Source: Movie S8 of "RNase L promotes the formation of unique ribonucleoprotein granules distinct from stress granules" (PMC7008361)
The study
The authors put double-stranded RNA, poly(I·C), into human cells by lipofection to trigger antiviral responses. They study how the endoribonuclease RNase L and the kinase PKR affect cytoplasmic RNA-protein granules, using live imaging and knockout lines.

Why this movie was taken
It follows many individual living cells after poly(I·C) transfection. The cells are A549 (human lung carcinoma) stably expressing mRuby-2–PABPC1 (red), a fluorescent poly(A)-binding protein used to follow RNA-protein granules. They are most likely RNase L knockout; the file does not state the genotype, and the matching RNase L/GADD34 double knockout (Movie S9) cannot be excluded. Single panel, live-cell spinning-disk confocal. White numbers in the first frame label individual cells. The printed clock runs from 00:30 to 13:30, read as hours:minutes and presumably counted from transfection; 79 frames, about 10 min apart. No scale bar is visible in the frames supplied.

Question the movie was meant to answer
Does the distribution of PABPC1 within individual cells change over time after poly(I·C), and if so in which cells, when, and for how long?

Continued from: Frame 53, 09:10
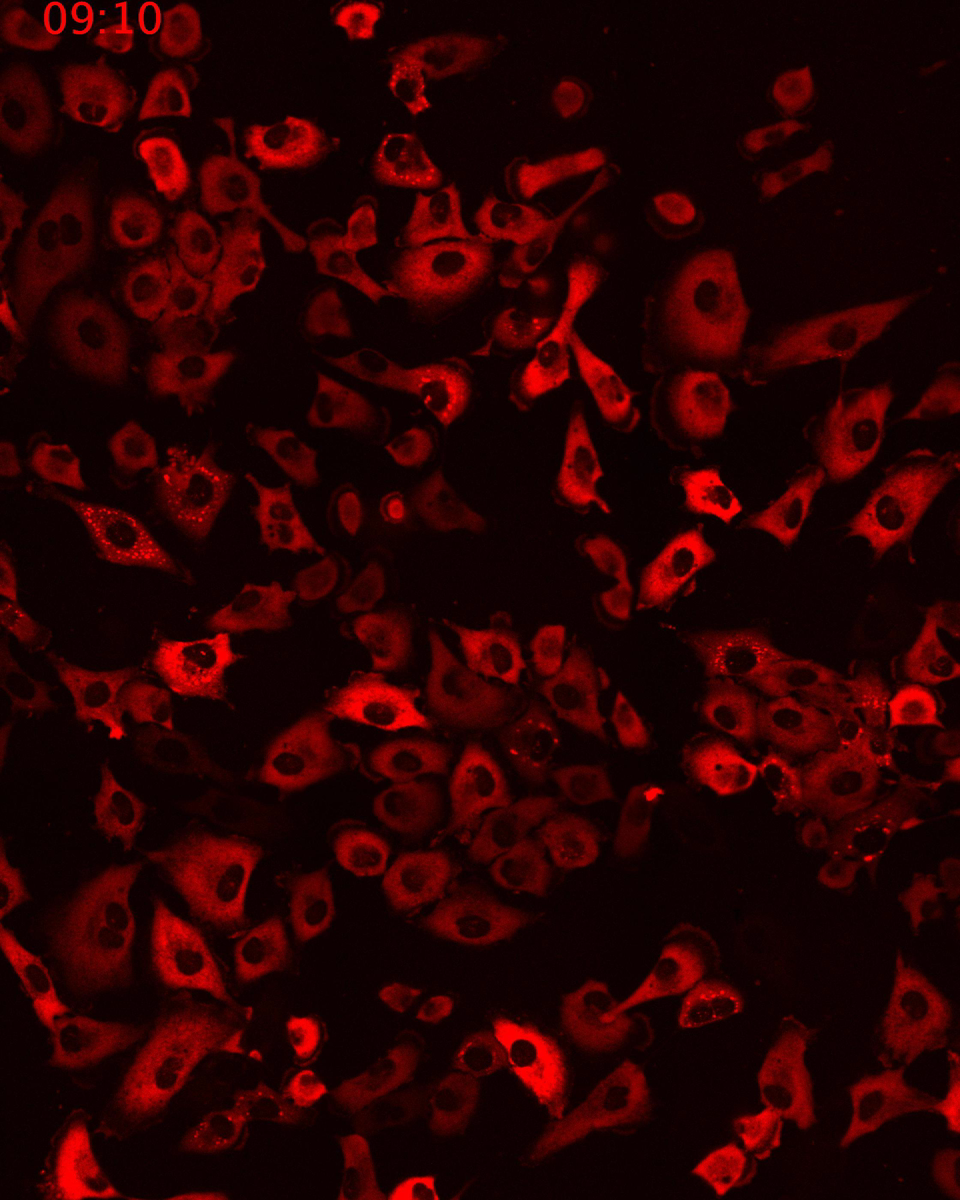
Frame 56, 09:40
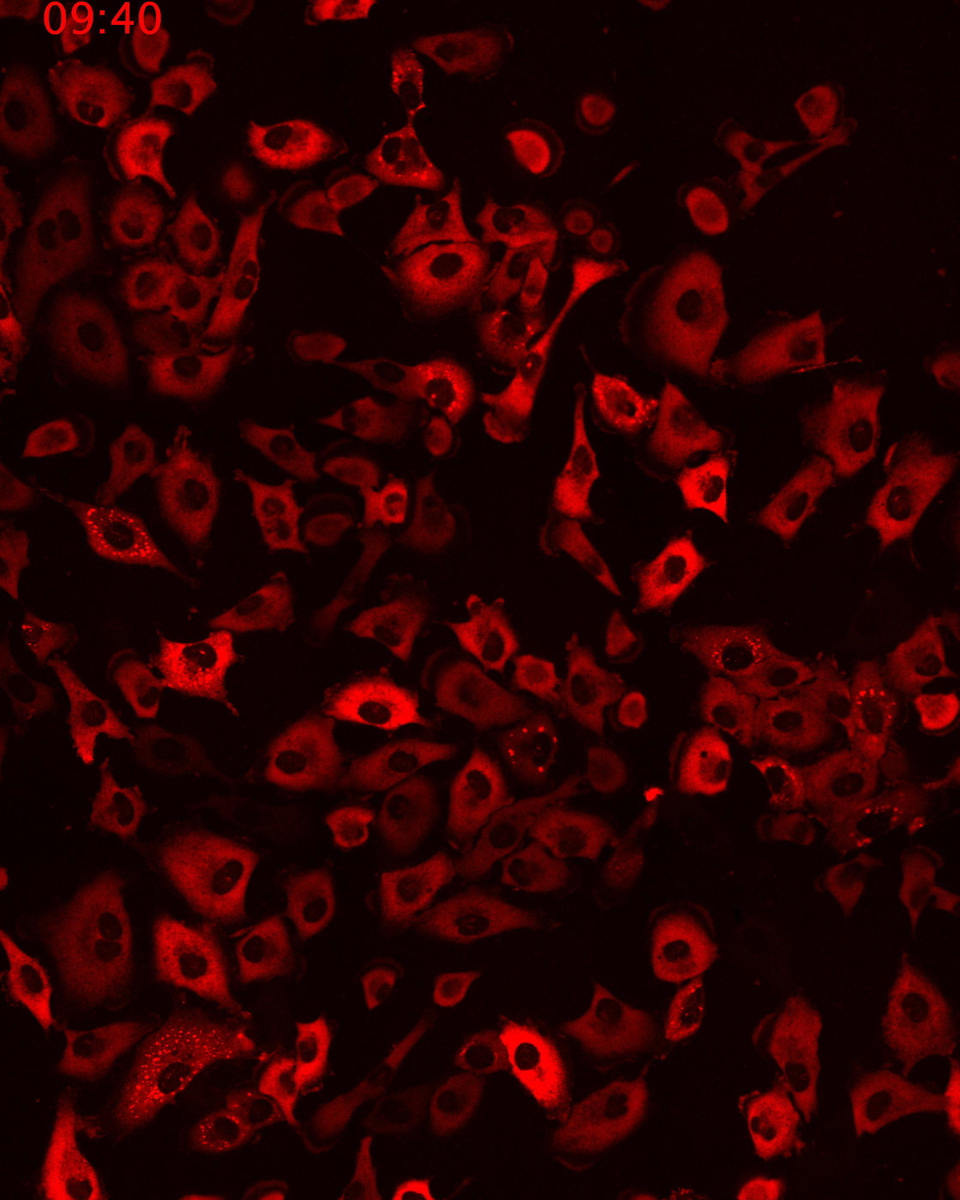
The granule cycle continues with the same asymmetry: cells condense PABPC1 abruptly but redisperse it gradually. A spindle-shaped cell right of upper centre stays smooth to 09:30, then at 09:40 is full of granules and has pulled in its long process. The retraction may accompany the stress or simply be a migration step; one cell cannot tell. A large lower-left cell also switches on, smooth at 09:10 and filled with fine scattered granules from 09:20 onward. It lies beside the cell that cleared at 08:30 and had shown no granules before, so first responses still occur nine hours in.

The cell left of centre that switched on at 08:20 loses its granules progressively and is smooth by 09:40, about 80 minutes after onset. Its elongated neighbour keeps them as fewer, larger granules, so adjacent cells are probably restoring translation on separate schedules. The two granular upper daughters become joined by a thin bridge from about 09:20–09:30. Cell 53 remains granular; the small lower-central responder's ring shrinks to one side of its nucleus. Nuclei stay dark, still giving no sign of RNase L-driven nuclear PABPC1.

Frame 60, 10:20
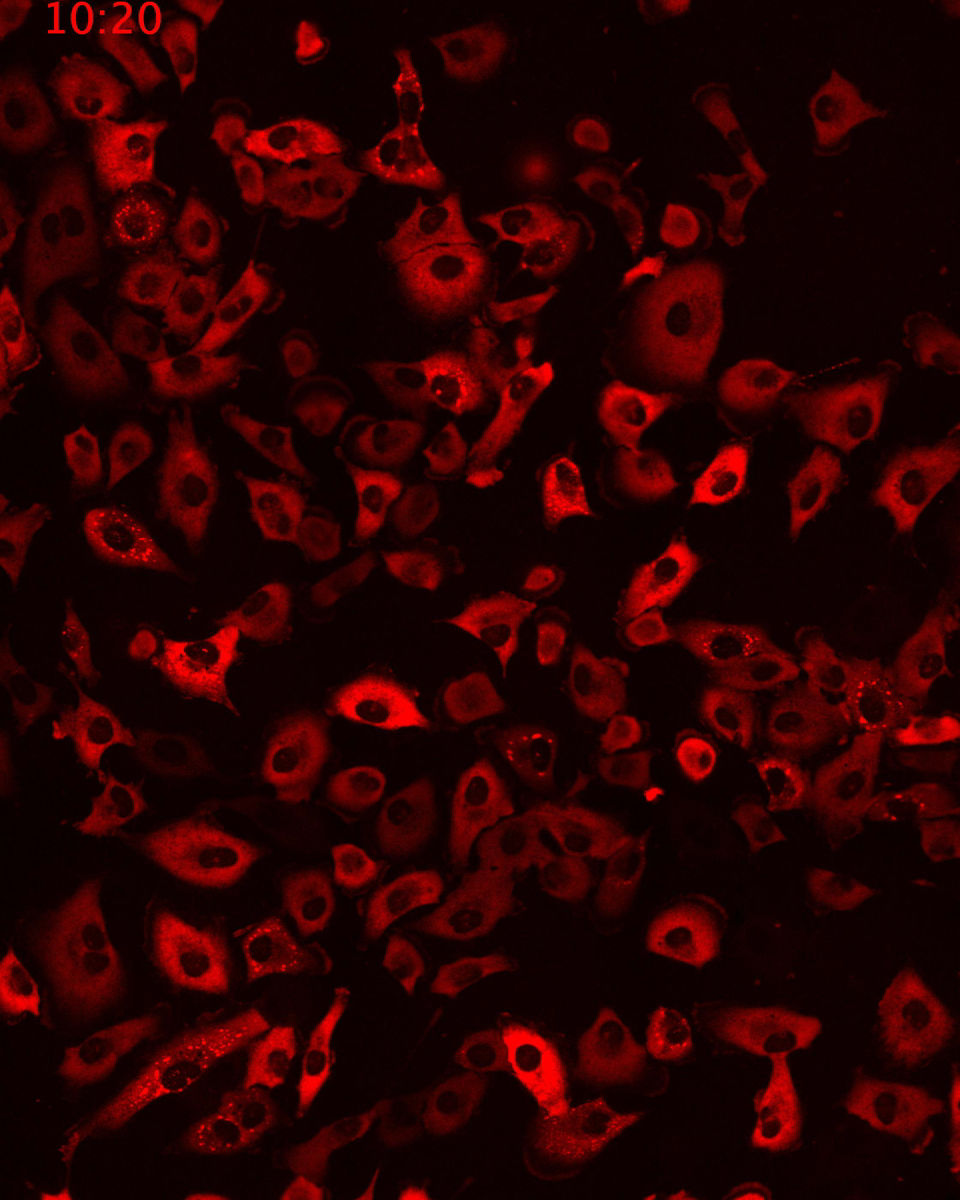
The cells are still crossing the granule threshold ten hours in, probably because PKR signalling keeps newly blocking translation in some of them. A cell at the upper left is smooth at 10:00, but by 10:10 PABPC1 granules crowd its dark nucleus. A small lower-left cell is distinctly punctate by 10:10, and a bottom-central cell becomes finely granular at 10:20.

The process-bearing cell that switched on at 09:40 coarsens to fewer granules, then is nearly smooth by 10:20, an episode of about 40 minutes. Its spindle-shaped neighbour then becomes granular at 10:20 as its own long process disappears. That repeats the pairing of onset with retraction, but this process was already thinning while PABPC1 was smooth, so granules are unlikely to be driving it.

The small lower-central cell finally loses its last perinuclear granules by about 10:20, some nine hours after onset, so even a block this long stays reversible. The bridge between the two granular upper daughters widens until their cytoplasm looks continuous. The large lower-left cell stretches into a long spindle while staying granular, so a granule-forming cell can still remodel its shape. The elongated left-hand cell's granules dim slightly after about 100 minutes.

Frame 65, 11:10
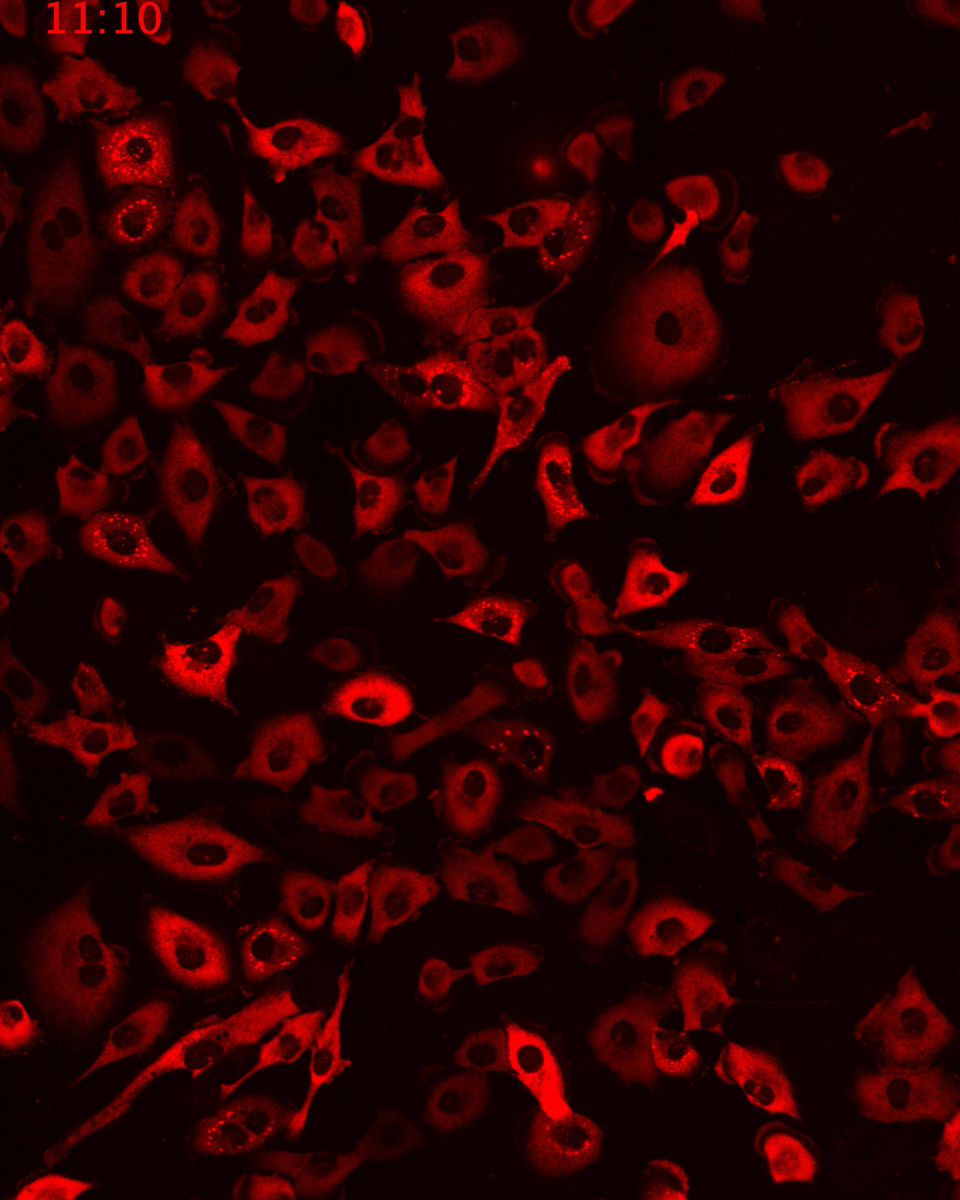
Translation is probably still being blocked and restored cell by cell, with abrupt onset. A triangular central cell is smooth at 10:20, fills with fine PABPC1 granules by 10:30, then gathers fewer, larger ones around its nucleus, repeating the coarsening seen earlier. At the upper left, the cell above the one with a perinuclear granule ring is filled with granules by 10:30 and stays granular. In the right-hand cluster, the cell that was granular from 05:50 to about 06:30 has a second, weaker episode from 10:40 and is nearly smooth by 11:10, so feedback, perhaps through GADD34–PP1, can end some late relapses quickly.

The two bridged upper daughters lose most of their granules by about 10:50–11:00 as they draw together into one multinucleate cell; recovering together fits a shared cytoplasm in which the phosphatase acts on both. The long lower-left spindle clears by about 11:00, after some 100 minutes, while still elongated; the bottom-central cell clears by about 11:20, after about an hour. The elongated left-hand cell remains clearly granular after 150 minutes, so its earlier dimming did not mark imminent recovery. The dim cell near the centre, on since 07:20, also persists. Granular cells' nuclei stay dark, so RNase L-driven nuclear PABPC1 remains unseen.

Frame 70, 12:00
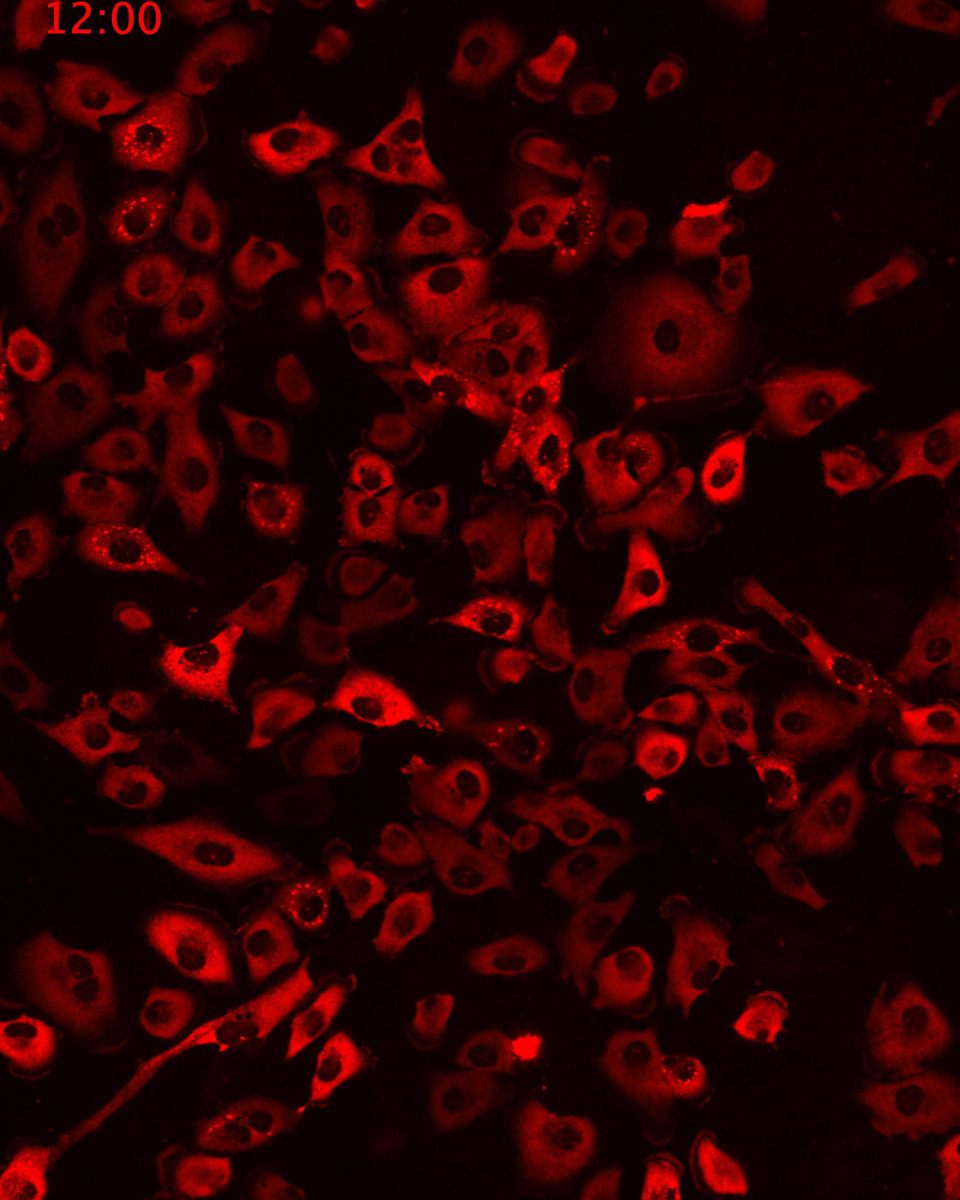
The granule state still switches on abruptly in separate cells, and a cell that passed through it much earlier now probably dies. In the lower left, a cell with smooth PABPC1 until 11:20 carries a ring of granules around its nucleus at 11:30 and keeps it. Its granular neighbour clears by about 11:40, so adjacent cells again seem to block and restore translation on separate schedules. A cell left of centre becomes clearly granular by 11:40, and an elongated one in the upper central cluster by about 11:30; both stay granular.

Very bright cell 62 in the lower central group, granular from 04:20 to about 05:00 and smooth since, begins to shrink at 11:40, becomes a small, lobed body at 11:50 and does not respread by 12:00. Such loss of spread area with blebbing suggests apoptosis, though mitotic rounding is not excluded. It follows recovery by nearly seven hours and is not preceded by fresh granules, so dsRNA could be the cause, but one cell cannot show it.

The elongated left-hand cell is still granular after 200 minutes, and the upper-left pair also persists. Their nuclei remain low in PABPC1.

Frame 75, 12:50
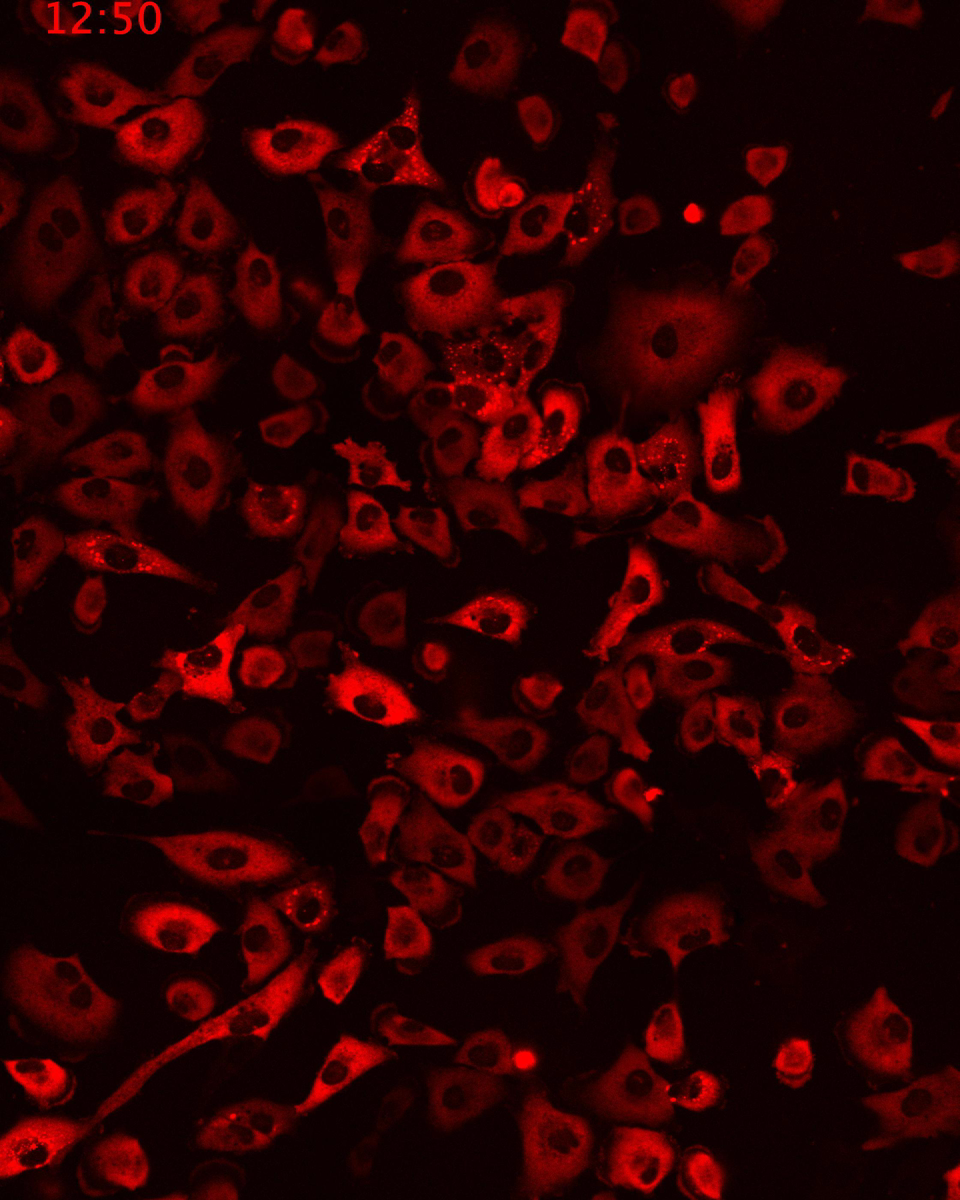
The cells are still switching translation off and on separately almost 13 hours in. The upper-left pair finally recovers: the lower cell's PABPC1 redisperses by about 12:30 and the upper one's by about 12:40–12:50, each after roughly two hours. The dim cell near the centre clears by 12:20, after nearly five hours. Even these long blocks therefore stay reversible, probably through eIF2α dephosphorylation. The triangular upper-central cell formed by the two joined daughters does the opposite: cleared at about 11:00, it is granular throughout again at 12:20. Its nuclei share one cytoplasm, so the PKR signal probably spreads across it all. A cell right of centre becomes clearly punctate by 12:30, and one in the central cluster by 12:40.

Two small, touching daughters in the lower centre, born by 11:50, become punctate together around 12:10–12:20, perhaps because they inherited the same dsRNA; by 12:50 one has smoothed while the other keeps its granules. The elongated left-hand cell is still granular after 250 minutes.

The shrunken cell 62 stays a compact sphere without respreading, strengthening the case for death over mitosis. Granular cells' nuclei remain dark.

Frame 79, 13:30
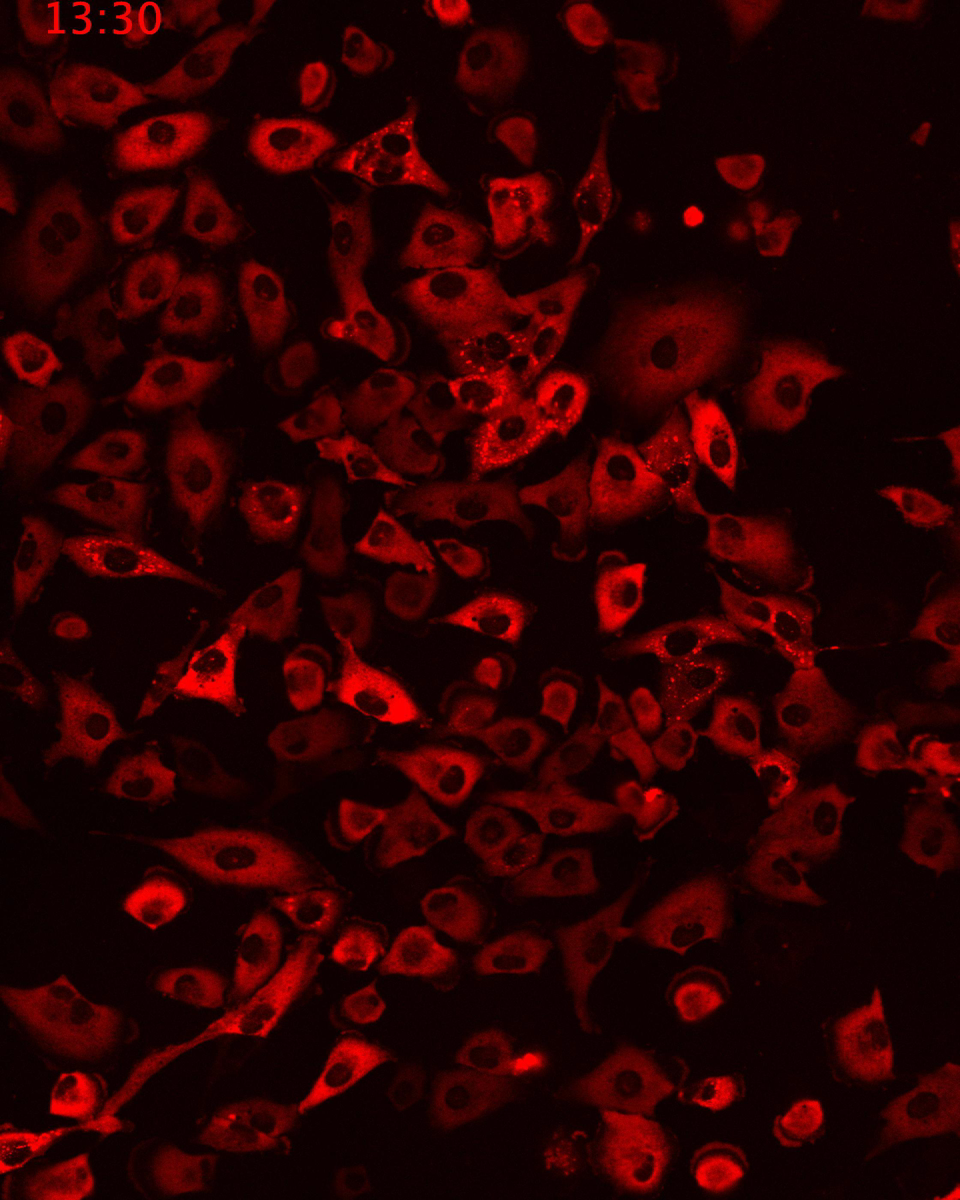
The cells end the movie still blocking and restoring translation independently. A cell below right of centre becomes punctate by 13:20, and one in the central cluster follows by 13:30. In the upper central cluster a bright cell that was granular at 12:50 is nearly smooth by 13:30, while the small lower-left cell's perinuclear ring dwindles after two hours. The multinucleate triangular cell keeps fewer, larger granules, again consistent with coarsening. The elongated left-hand cell remains granular after 290 minutes and the small right-hand cell after nearly eight hours.

Some cells probably die. The bottom-central cell that was granular from 10:20 to about 11:10 and then smooth loses its spread shape between 12:50 and 13:00, leaving a dim, lumpy cluster that never respreads, and a smooth cell near the top shrinks similarly by 13:10. Fragmentation like this suggests apoptosis, and its lumps are not granules. The compact sphere of cell 62 does not respread either. Two of these three had recovered from an earlier granule episode, so recovery does not guarantee survival.

Granular cells' nuclei stay dark, fitting absent RNase L. RNase L-knockout A549 cells are known to use GADD34 to dissolve their granules [PMC9388085], so repeated dissolution favours intact GADD34, but other phosphatase activity could contribute and the genotype stays unproven.

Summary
These A549 cells switch their cytoplasmic mRNA-protein pool between dispersed and condensed states, each on its own schedule. At 00:30 PABPC1 is smooth in the cytoplasm and low in the nucleus, as expected if mRNAs are mostly translating. From 00:50–01:10, individual cells form PABPC1 granules, often within one 10-minute step. Known biology suggests that cytosolic dsRNA activates PKR, eIF2α phosphorylation blocks initiation, and freed mRNAs condense into stress granules. Translation and eIF2α were not measured here.

In several cells, fine granules become fewer, larger and more perinuclear (04:20–05:00), yet even these dissolve (by about 06:10). Loss is usually slower than onset, and PABPC1 redisperses in the cytoplasm, probably through GADD34–PP1 feedback, as reported in RNase L-knockout A549 cells [PMC9388085]. New episodes continue to 13:30, and several cells relapse after becoming smooth. Cells still round up and divide, including one that had recovered, and a few probably die. Granular cells' nuclei stay dark, consistent with absent RNase L activity.

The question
Yes: PABPC1 moves from diffuse to granular and often back, in a changing minority of cells. Clear episodes last about 20–30 minutes (cell 50, 01:50–02:20), 100 minutes (central cell, 04:20–06:10), or much longer: small lower-central cell 66 is granular from 01:10 to about 10:10, and a small right-hand cell from 05:40 to the end. The same cell can respond twice: the lower-left cell at 04:00–05:10 and 07:10–08:50, and the elongated left-hand cell at 06:00–07:30 and from 08:40 to the end.

The movie answers clearly that responses are asynchronous, often reversible and sometimes repeated. It answers only partly which cells respond and for how long: numbers appear only at 00:30, cells crawl and divide, and some episodes outlast the recording. It cannot identify granule type or genotype.

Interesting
Relapse is common and well supported. Besides the two cells above, dim cell 87, the star-shaped cell and the multinucleate upper cell each clear and then condense again, with smooth gaps of roughly 40 minutes to two hours. Other work in RNase L-knockout A549 cells saw repeated rounds accompanied by new PKR foci [PMC9388085]; here the cause is a guess. Imaging PKR with PABPC1 and a GADD34 reporter would test whether new dsRNA or waning feedback restarts the block.

Some sisters switch on within about 10 minutes of each other: the right-hand pair (05:40–05:50), the upper daughters (08:50–09:00), and the lower-central pair (12:10–12:20). They may inherit similar dsRNA or PKR levels, but the right-hand and lower-central pairs recover at different times, and only one daughter of cell 6 responds, so confidence is low. Lineage tracking with labelled poly(I·C), compared with unrelated neighbours, would decide.

At least three cells that probably die had earlier granule episodes: a small left-hand cell (fragmenting at 09:10), cell 62 (from 11:40) and a bottom-central cell (by 13:00); one near the top had none evident. Death came one to seven hours after granules faded, so damage might outlast the visible block, or death could be unrelated to dsRNA. The link is a guess. A caspase reporter, mock-transfected controls and PKR knockouts would test it.

